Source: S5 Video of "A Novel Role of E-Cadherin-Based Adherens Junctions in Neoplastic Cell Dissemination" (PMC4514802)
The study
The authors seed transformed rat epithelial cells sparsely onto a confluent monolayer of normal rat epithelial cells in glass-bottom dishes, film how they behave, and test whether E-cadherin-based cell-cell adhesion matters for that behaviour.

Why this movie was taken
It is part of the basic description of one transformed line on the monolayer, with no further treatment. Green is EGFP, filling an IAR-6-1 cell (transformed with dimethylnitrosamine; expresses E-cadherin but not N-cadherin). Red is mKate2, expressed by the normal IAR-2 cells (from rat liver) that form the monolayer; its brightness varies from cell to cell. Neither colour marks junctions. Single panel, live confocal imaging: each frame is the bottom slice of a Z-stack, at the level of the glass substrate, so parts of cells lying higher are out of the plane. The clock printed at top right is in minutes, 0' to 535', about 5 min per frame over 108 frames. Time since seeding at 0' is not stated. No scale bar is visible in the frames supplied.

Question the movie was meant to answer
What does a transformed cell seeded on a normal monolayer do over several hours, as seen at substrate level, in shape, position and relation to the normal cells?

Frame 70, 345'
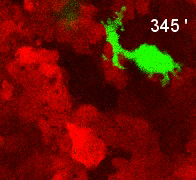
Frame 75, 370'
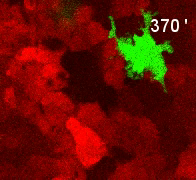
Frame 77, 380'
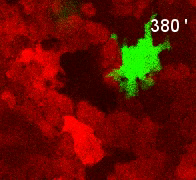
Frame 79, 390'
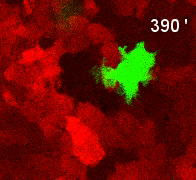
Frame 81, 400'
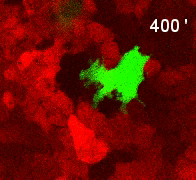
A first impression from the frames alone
Two deep insertions between IAR-2 cells both fail, whereas the front in the dim space is filled by the body. Seen: a long arm between IAR-2 cells grows to 345' and is withdrawn by 370' to 390'; a second front pushes between other IAR-2 cells, fills with EGFP by 490', then loses volume as its neck thins to a thread by 530'. In between, the thin front entering the dim space is followed by the whole body. Inference: thin processes pass the IAR-2 borders easily, but a bulky part, perhaps the nucleus, does not, so the sheet acts as a size-dependent gate. Known: nuclear size limits passage through tight spaces in other migrating cells. A change of polarity unrelated to confinement is also possible.

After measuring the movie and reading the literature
Cancer-like cell explores several routes, withdraws arms
A transformed cell crawling under a sheet of normal cells withdraws two large arms from between them, but it also withdraws an arm from the dark patch and its body pushes one normal cell's edge aside, so this single movie does not show the sheet blocking bulky parts.

What could decide the proposed mechanism is missing: no nuclear, myosin or junction label, and one cell. The nuclear gate is thus untested here, neither shown nor excluded.

The cell reaches the glass at about 185' and crawls among normal IAR-2 cells. Both large arms that entered between IAR-2 cells did shrink (2 of 2). Arm 1 peaks at 335' (783 px) and is nearly gone by 370-390'. Front 2 peaks at 480' with 40% of the green area and falls to 198 px by 535', still on a thread. IAR-2 signal in its footprint drops from 150 to 87 and returns to 141.

The contrast with the dim space does not hold up well. A prong lying in that space shrank from 258 to 2 px between 450' and 475' (1 of 1), although the body returned there later. In an automatic tally, 8 of 15 protrusion events were withdrawn: 2 of 6 on bright ground, 5 of 8 on intermediate, 1 of 1 on dim. These events overlap. Grouped into episodes, bright ground has 1 of 3 followed by the body, so the numbers neither show nor exclude a gate. On its way into the dim space, the body displaced the lower end of an IAR-2 column: at 425-450' 73-78% of the crossing lay on formerly bright ground. At its widest (410') only 51% did and 36% was already dim, so it also used ground beside the column. The dim space may hold a weakly labelled cell.

Evidence against my reading: both big arms on bright ground failed, and front 2's neck narrowed from 18 to 10 px before most of its loss, as re-closure or confinement would predict. For it: front 2 was about as thick as the body at 480', and the body centre stayed mostly 26-36 um from the neck while it drained. I infer arm competition and repolarisation (about 65%), with re-closure of the sheet next (20%).

In S7, another IAR-6-1 cell, 10 of 15 events were withdrawn (4 of 7 away from the edge), in a shifting field. That supports arm withdrawal as common, not any gate.

Fig 4A prints stills of both arms, and its track includes the small final reversal, undiscussed in the text read. Nearest opened paper: melanoma cells send transient probing projections under endothelium (PMC4266671). Softer nuclei did not help tumour cells cross endothelium. Partly right observation, unsupported explanation, low interest.

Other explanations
1. The IAR-2 sheet re-closes around the neck and drives out front 2: about 20%. For: neck 18 to 10 px before most area is lost; red returns, 87 to 141. Against: neighbours passively filling vacated space look the same; 1 event, 5 min sampling.

2. Size gate set by the nucleus: about 10%. For: 2 of 2 large red-ground arms abandoned by the body; the passage was 14-20 px (10-15 um) wide at 470-480'. Against: a dim-space prong was also lost, the body displaced IAR-2 material in 1 episode, body centre far from the neck. The nucleus is unseen, so it is not refuted. PMC8157058: lamin A/C depletion did not speed tumour cells across endothelium.

3. Focus or optical-section artefact: about 5%. For: a single bottom slice, saturated EGFP. Against: three thresholds agree and the red footprint falls and recovers.

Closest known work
Nearest: PMC4266671 (opened, passages): uveal melanoma cells in endothelial sheets send transient projections that probe the space under the monolayer; the gap then opens to the size of the cell. Same: temporary arms beneath normal cells. Differs: melanoma, endothelium, hydrogel. What is left as new: only that larger arms are withdrawn by a transformed epithelial cell under an epithelial sheet, in one cell plus rough support from S7.

PMC4514802 (source, opened): same cell, stills and track, withdrawals not discussed.
PMC4183660 (opened, passages): cancer cells displace endothelial cells; arm withdrawal not found in passages read.
PMC8157058 (opened, passages): lamin A/C knockdown eases rigid pores but not endothelial crossing. Differs: endothelium.
PMC12757058 (opened, passages): competing arms with seesaw oscillations in branched cells. Differs: networks, no sheet.
PMC7265309 (opened, passages): microtubule-controlled arm retraction in dendritic cells. Differs: amoeboid cells.
PMC10150694: abstract only; competing fronts in neutrophil-like cells.

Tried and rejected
Repeated frames: none. Threshold dependence of front 2: none of note. Automatic neck finder before 480' sometimes picked the fork in the dim space; replaced by fixed-line widths. Protrusion tally by ground: does not show a difference and is too small and non-independent to exclude one. My first statement that the body crossed a closed IAR-2 column was narrowed after a check. My description of the lower arm at 260' as being in dim space was narrowed: its ground red is about 75, intermediate. Locating the nucleus: not possible with saturated EGFP.

